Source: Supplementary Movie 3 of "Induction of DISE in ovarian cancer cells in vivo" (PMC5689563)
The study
The authors put a short hairpin RNA (shL3), derived from the CD95 ligand gene, into human HeyA8 ovarian cancer cells and test what it does to them in culture and in mice. Their earlier work had reported such hairpins to be toxic to cancer cells. Here shL3 is carried on pTIP, a lentiviral vector that expresses the hairpin when doxycycline (Dox) is added.

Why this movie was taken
HeyA8-pTIP-shL3 cells were kept in Dox for an extended time and followed by live imaging. This is one field of one well (H5); a separate movie shows cells with a scrambled control hairpin (pTIP-shScr), also in Dox. Single panel, label-free phase contrast (grey), with no fluorescent marker shown; IncuCyte ZOOM, 10x objective. The field is 1.70 x 1.27 mm; scale bar 300 µm. The printed clock runs from day 3, 6:00 to day 10, 21:06; what its zero corresponds to is not stated. About 43 distinct frames, so roughly 4 h apart on average.

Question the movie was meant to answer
What happens to the number, shape and coverage of these cells during prolonged exposure to Dox?

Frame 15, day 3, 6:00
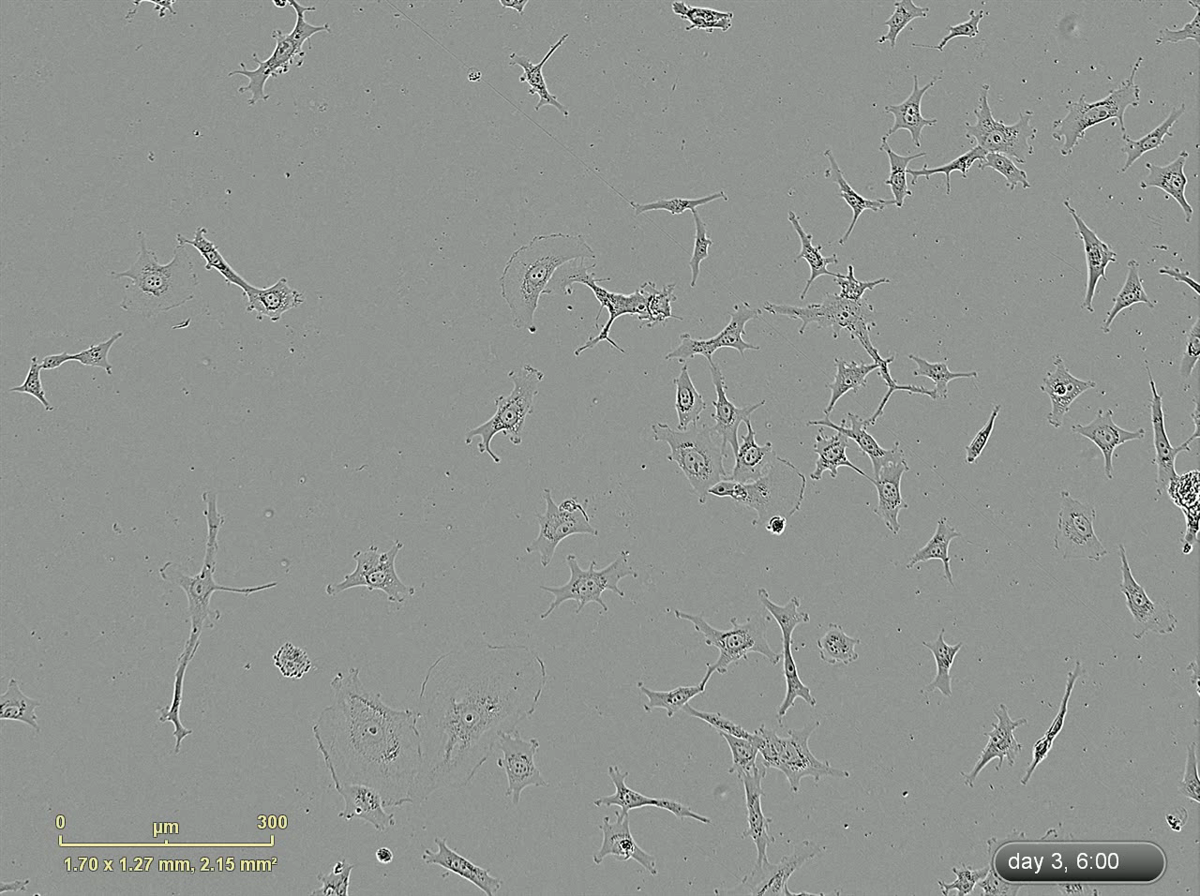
HeyA8 ovarian cancer cells grip the plastic through adhesions, crawl on actin-driven protrusions and, left unperturbed, normally divide until they crowd into a near-continuous layer. In these cells, Dox switches on shL3 from pTIP. A hairpin like this is normally cut by Dicer into a short duplex, and one strand guides Argonaute to matching mRNAs; in colon cancer cells, loss of Dicer abolishes shL3 toxicity (PMC5655136). The authors' earlier work found such hairpins toxic to cancer cells, so the test is whether the population under sustained expression still outgrows its losses.

At this point the population is sparse, with roughly 85 attached cells, singly or in loose chains, and most of the substrate bare. Most are polarised, spindle-shaped or stellate with long thin processes, so adhesion and cytoskeleton are working. A few have spread into very large, thin sheets, notably two neighbours in the lower left; these are probably cells that kept growing without dividing, perhaps polyploid or senescent, though phase contrast cannot show DNA content. A few small, dense round bodies and a coarse, blebbed mass at the right edge are probably dying cells or remnants, although a smooth round cell could be in mitosis. One frame cannot separate slow division from death, or show how much hairpin each cell makes.

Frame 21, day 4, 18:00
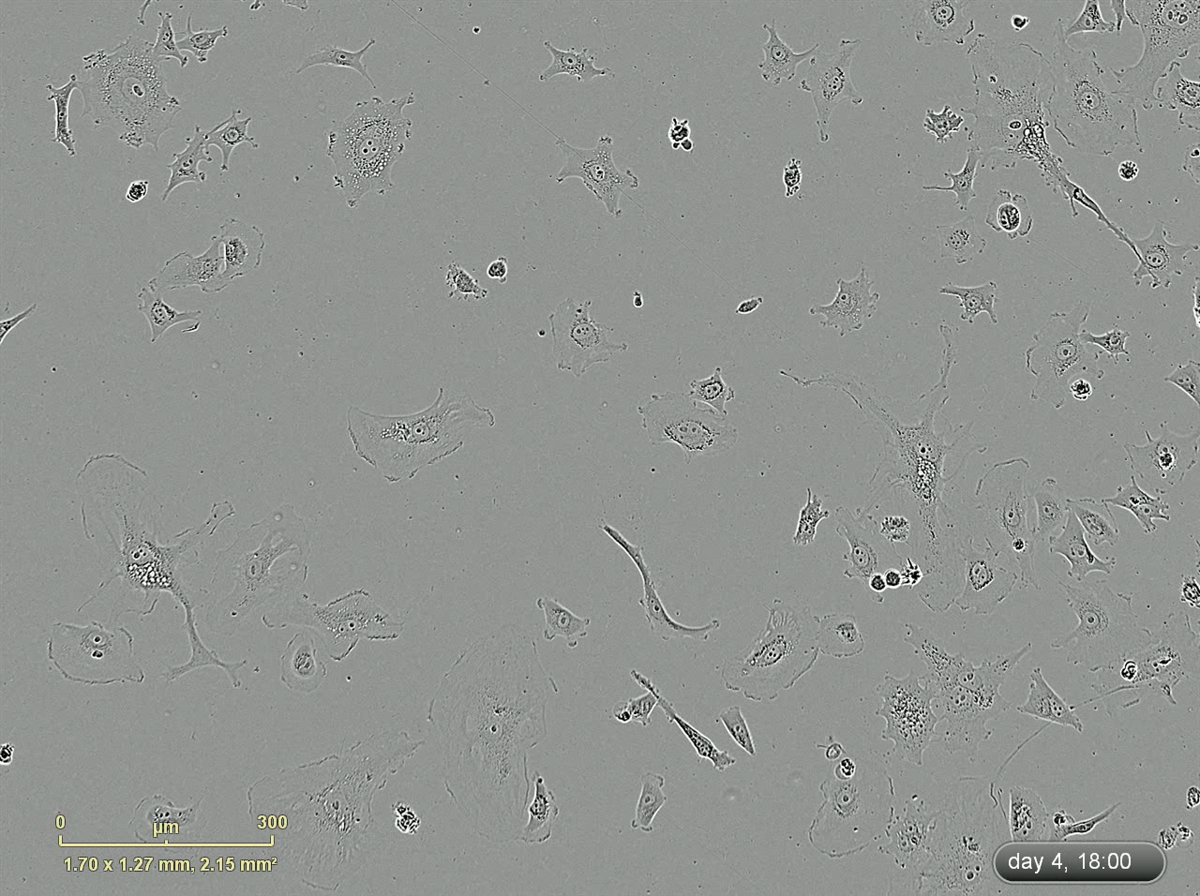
The population is stalling: over 36 h the attached cells fall slightly, to roughly 75, although unperturbed HeyA8 would be expected to at least double in that time. Instead, many more cells have become broad, thin sheets with ruffled margins and granules around the nucleus. They keep making mass and adhesions, probably while the cell cycle arrests or cytokinesis fails. Migration in and out of the field, and divisions missed between frames, limit the count.

Losses are clearer too. Dense, granular round bodies are more numerous, and one toward the upper right stays put for about 18 h, far too long for ordinary mitosis, so it is probably dead. The blebbed mass at the right edge has gone. Motility survives: giant cells pull out tails hundreds of micrometres long, then shorten them and spread again, so actomyosin still works. Division apparently balanced by death, and widespread arrest with some death, both fit; toxic gene silencing by shL3 is the likely cause, but this movie alone cannot show it.

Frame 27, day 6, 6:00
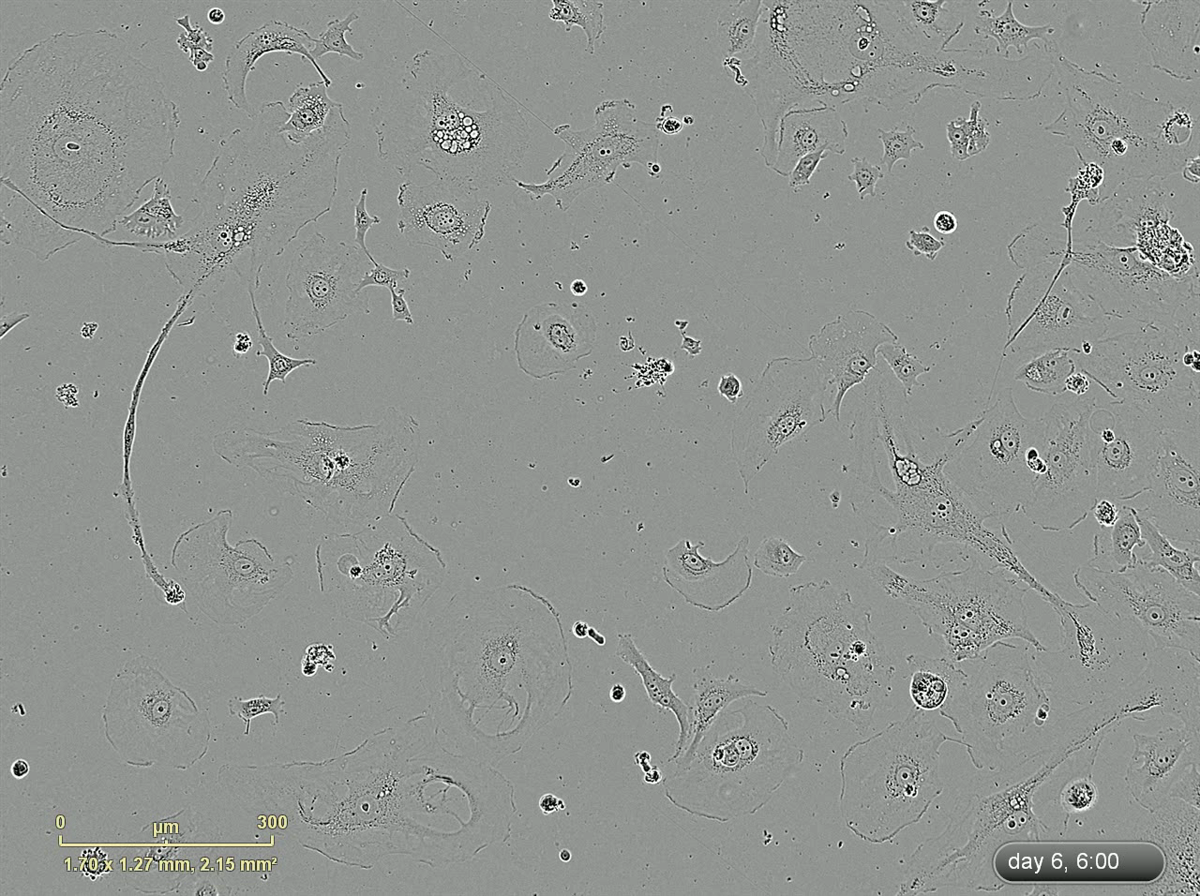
The population is now shifting further from making cells to making larger cells. By eye, attached cells still number about 65 to 70, yet their substrate coverage has risen because many spindle cells have given way to giant sheets, some over 200 µm wide. Several sheets appear to hold two or more nuclei, which favours growth with failed division over simple arrest, although fusion is possible. A giant cell near the upper margin seems to round up around day 5, 6:00, then reappears spread and later vacuolated; this could be an abortive mitosis, but sampling is too sparse to prove it.

Stress is deepening too: swollen vacuoles crowd beside nuclei, and a blebbed, probably dying mass persists at the right edge for about 24 h. One giant cell on the left crawls away while its rear stays anchored, stretching a tail to roughly 500 µm. Protrusion therefore still works, but adhesion release or rear contraction probably lags.

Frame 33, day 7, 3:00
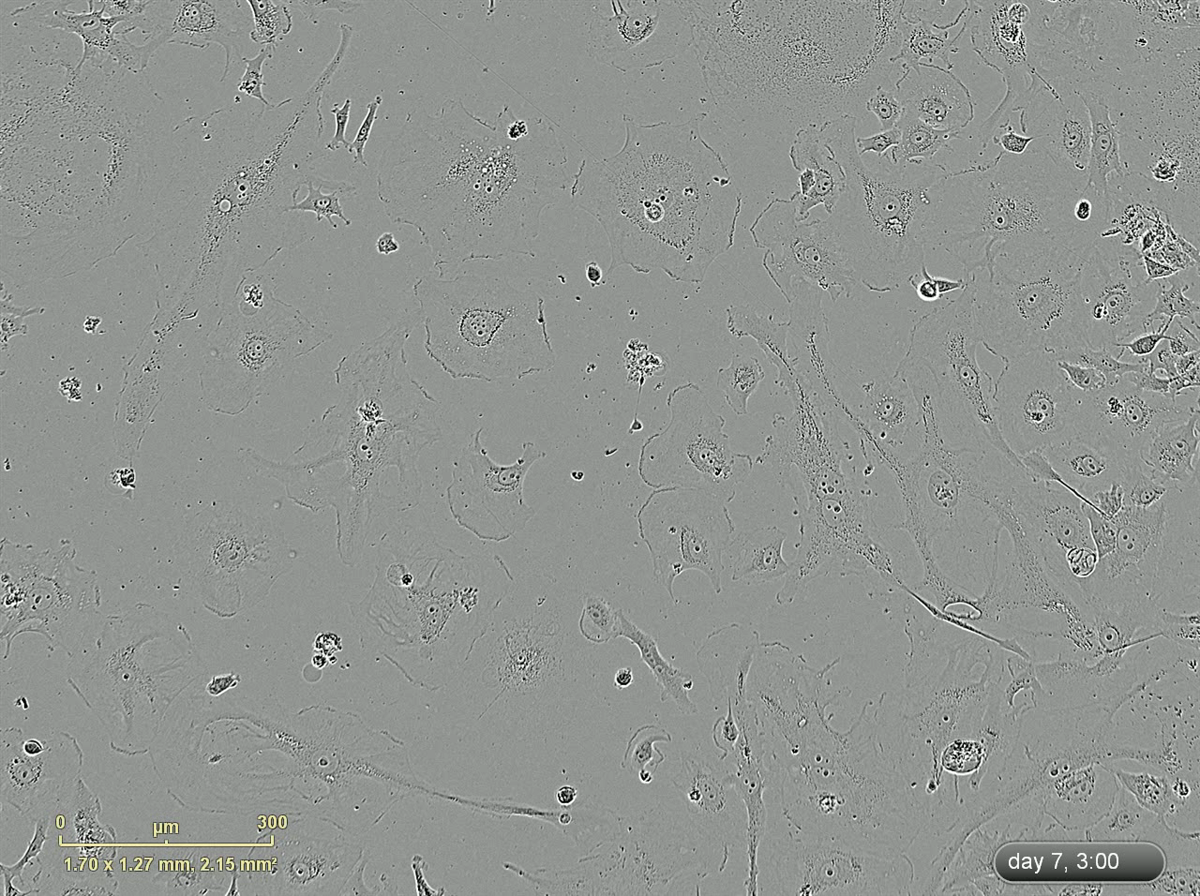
The resident population is still growing mainly by cell enlargement, while a new set of small cells begins to enter from the right. Large sheets now make the right half of the field almost continuous, and the resident cells, hard to count where margins overlap, show no matching surge. Some sheets still seem to hold two or more nuclei, as expected if growth continues through failed divisions. At day 7, 0:00 a spindle cell reaches in across the right border, and by 3:00 roughly ten small, angular cells cluster there, nearly all within about 200 µm of it. They have probably crawled in from outside; being compact beside the giants, they may be little affected by shL3, though nothing here reports that.

The blebbed mass persists just above them, about 45 h after it appeared, so it is probably a stressed or dying cell that has not yet detached.

The stress is partly reversible: the vacuole-packed giant near the upper margin loses most of its large vacuoles and stays spread. The left giant's tail persists to about day 7, 0:00, then slackens and broadens into a thin sheet, so its adhesions or tension can still remodel. Other giants pull out new tails. A vacuolated round cell at lower right lasts all 21 h, too long for normal mitosis.

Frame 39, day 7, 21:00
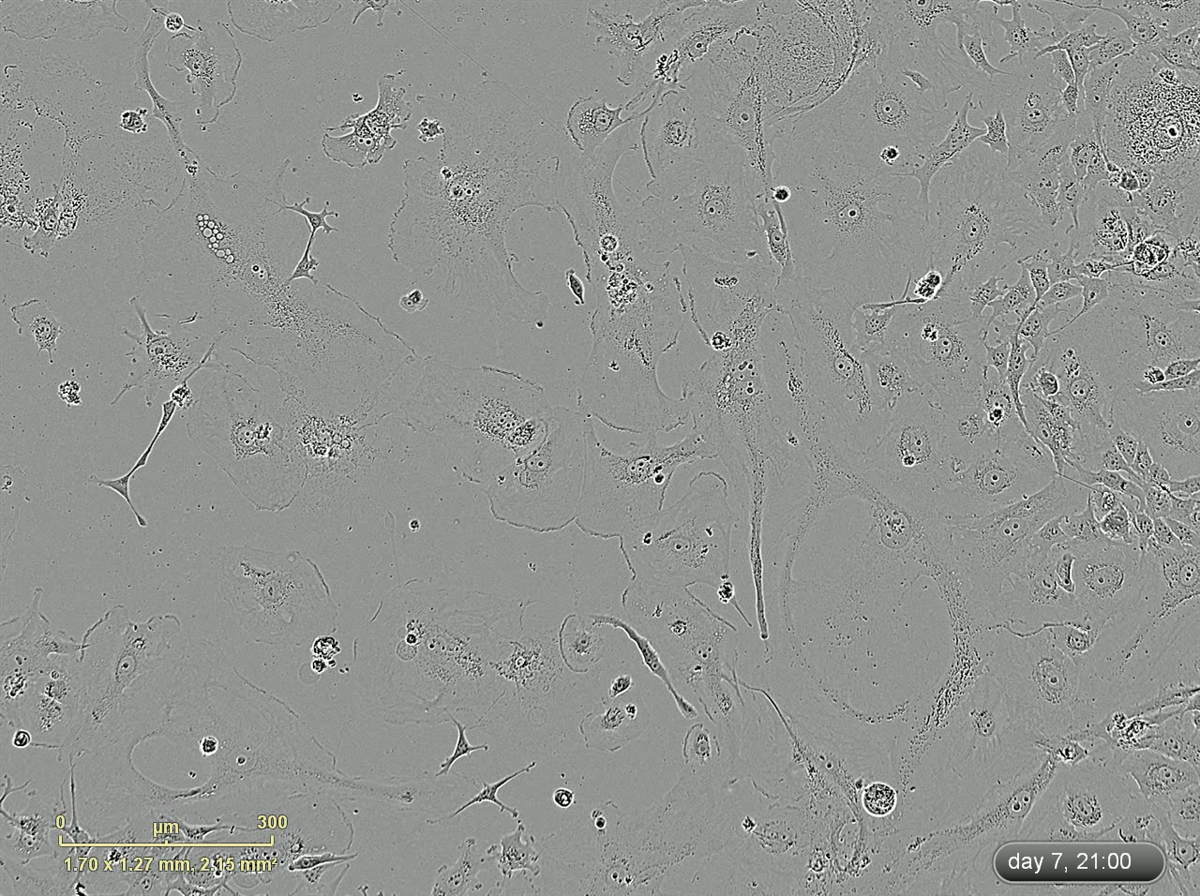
A second, small-celled population is invading from the right, among the giants. About a dozen small, angular cells become roughly 40 or more by eye in 18 h, first as a cluster against the right border, then as strands reaching about 300 µm inward between the sheets. They spread, change shape and migrate, so most are living cells. The rise is too fast for one round of ordinary division, and the cells appear at the border first, so entry from outside the field must contribute. The authors' legend calls them resistant cells growing into the field from the right; the movie shows the invasion, but nothing in it reports hairpin expression or why they resist. The blebbed mass persists beside them.

The left half remains sparse and dominated by giants. One near the centre rounds into a doublet around 9:00 and is flat again by 12:00, apparently as one cell, perhaps an attempted mitosis whose cytokinesis failed. The left giant repolarises into a fan while large vacuoles fill its body. The round vacuolated cell at lower right persists, so it is probably dying or dead.

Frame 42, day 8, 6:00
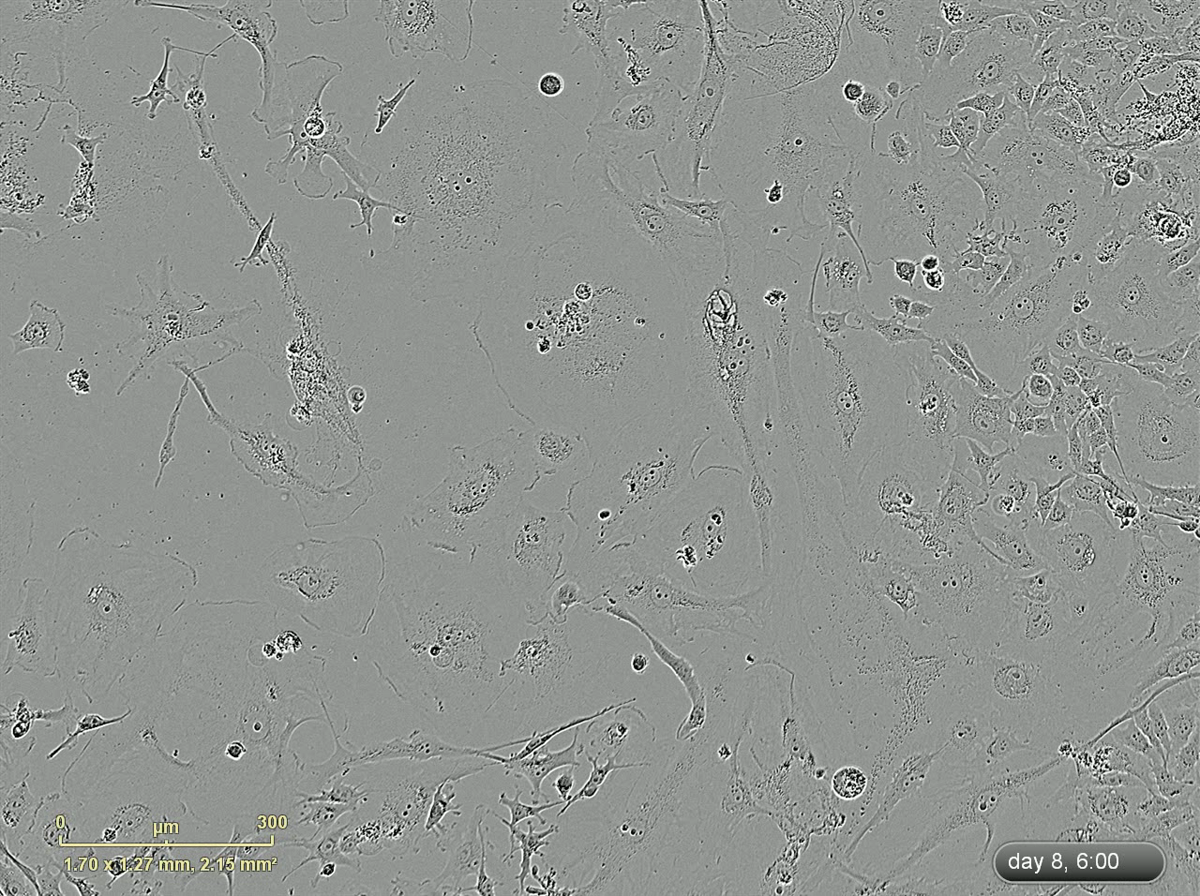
The small-celled population keeps expanding while several giants fail beside it. On the right, small cells increase from about 40 to perhaps 60 in 9 h, infilling the upper corner and pushing strands between giants; another group gathers along the lower margin. Local division probably contributes: several cells next to the upper-right giant round up at day 8, 0:00 and are no longer round at 3:00, when flat small cells occupy that spot, as mitosis would allow. Entry across the right border probably continues too. Whether these cells have lost the hairpin or only its effect is unknown.

The giants lose ground. The upper-right one turns from a smooth granular disc into a ragged, coarse mass, probably dying. The left giant's fan narrows into a granular strand, so contraction outlasts spreading. An elongated giant near the centre fills with vacuoles by 3:00, then most give way to a dense, lens-shaped body, suggesting membrane-trafficking or osmotic stress. A round doublet among the small cells lasts at least 6 h, too long for ordinary division.

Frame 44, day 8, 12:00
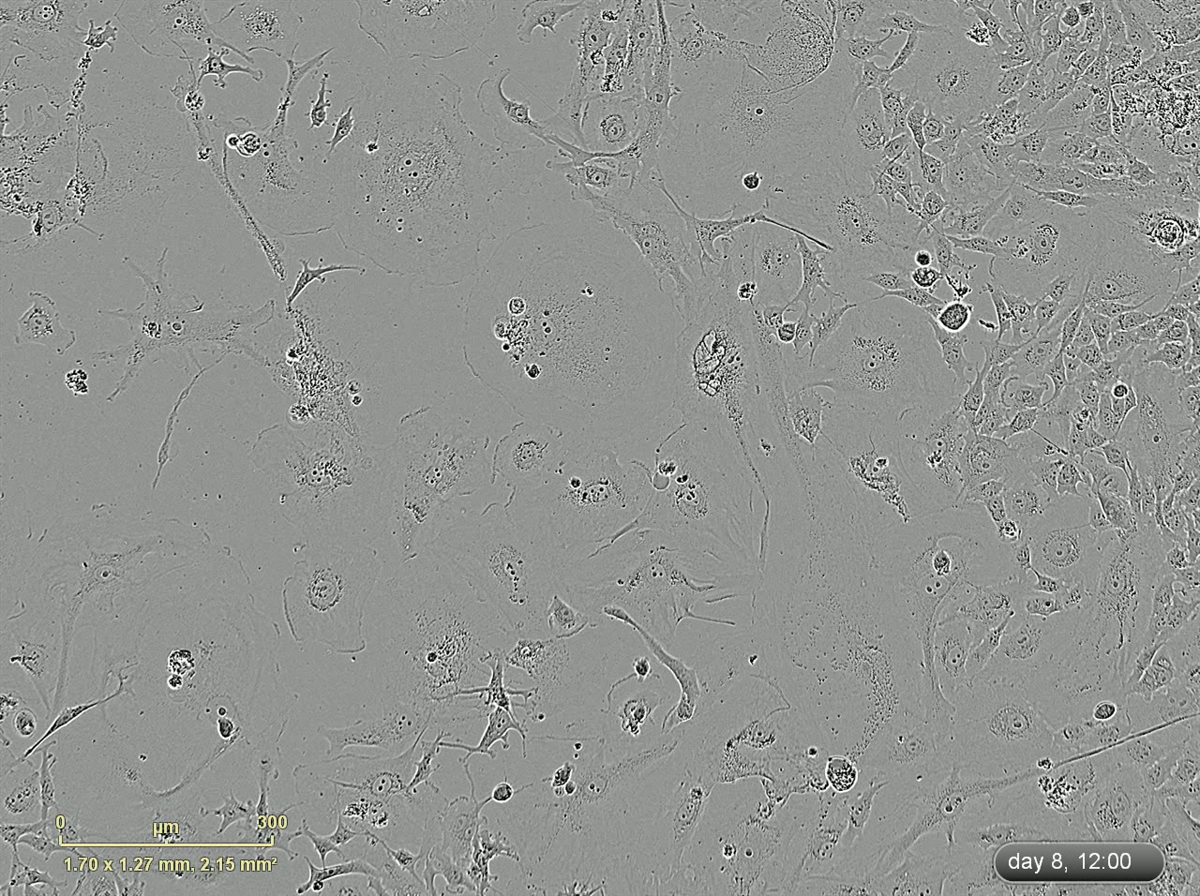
The small-celled population is consolidating its ground. On the right it now forms an almost continuous, interlocking layer between the giants, with perhaps 10 to 20 more cells by eye, although dense packing makes the count rough. Division probably contributes: a chain of four or five rounded cells appears beside a giant at 9:00, and flat, angular cells occupy that region by 12:00. Transient contraction could look the same, and migration still confounds the count. Dense round bodies persist near the doublet noted earlier, so death continues here too. A much larger rounded cell, about 45 µm wide, joins them where a flat giant lay at 9:00, so that giant is either entering mitosis or detaching.

The giants' fates diverge. The left one does not recover: its granular strand is still in place and its body stays a coarse, clumped mass rimmed by small round bodies, so it is probably dying. Its neighbour just below lets go of a long tether and re-spreads as a compact disc about 150 µm wide. The central elongated giant swells with large vacuoles again, so its dense lens was a passing state. A vacuolated giant near the small-cell border collapses into a coarse, shrunken mass, probably dying.

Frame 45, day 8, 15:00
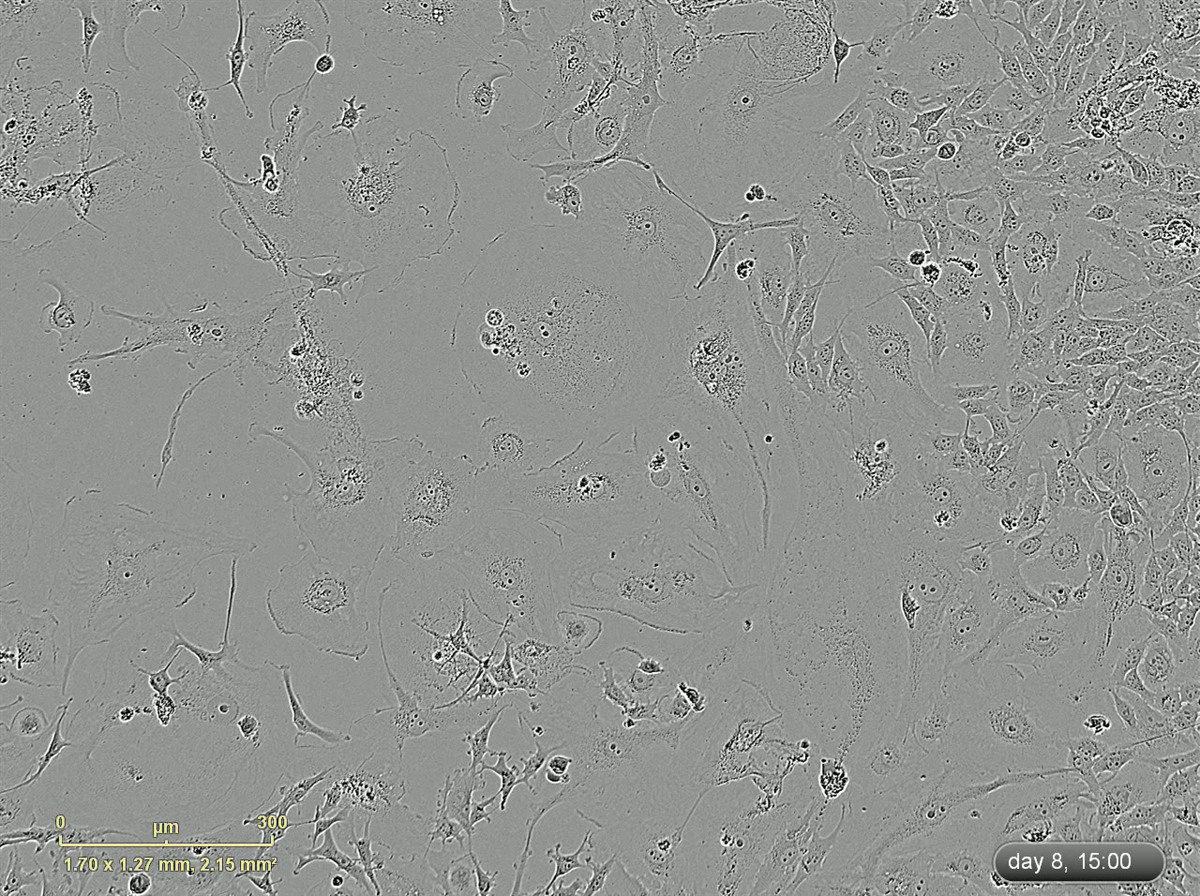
Both cell populations now show evidence of division, and the small cells are still advancing. The large rounded cell beside the doublet, which I left as either entering mitosis or detaching, is gone, and two flat granular cells, roughly 70 to 100 µm across, now spread over that spot. Since a flat giant lay there at 9:00, the likeliest reading is that a giant rounded, divided and its daughters re-adhered, though neighbours could have crawled in. Growth without division is therefore probably not permanent in every giant. Higher in the small-celled layer, a newly rounded cell only about 28 µm wide carries a dark bar across its middle, probably chromosomes aligned at metaphase. More small cells also line up at the left border of the layer. At least some cells can therefore probably still cycle in Dox, but whether they still express shL3 is unknown.

Death continues alongside. The doublet remains round and dense, and the long-lasting vacuolated round cell at lower right loses its smooth outline and becomes a coarse, irregular mass, supporting death. The central elongated giant again loses most of its large vacuoles, so that swelling remains reversible.

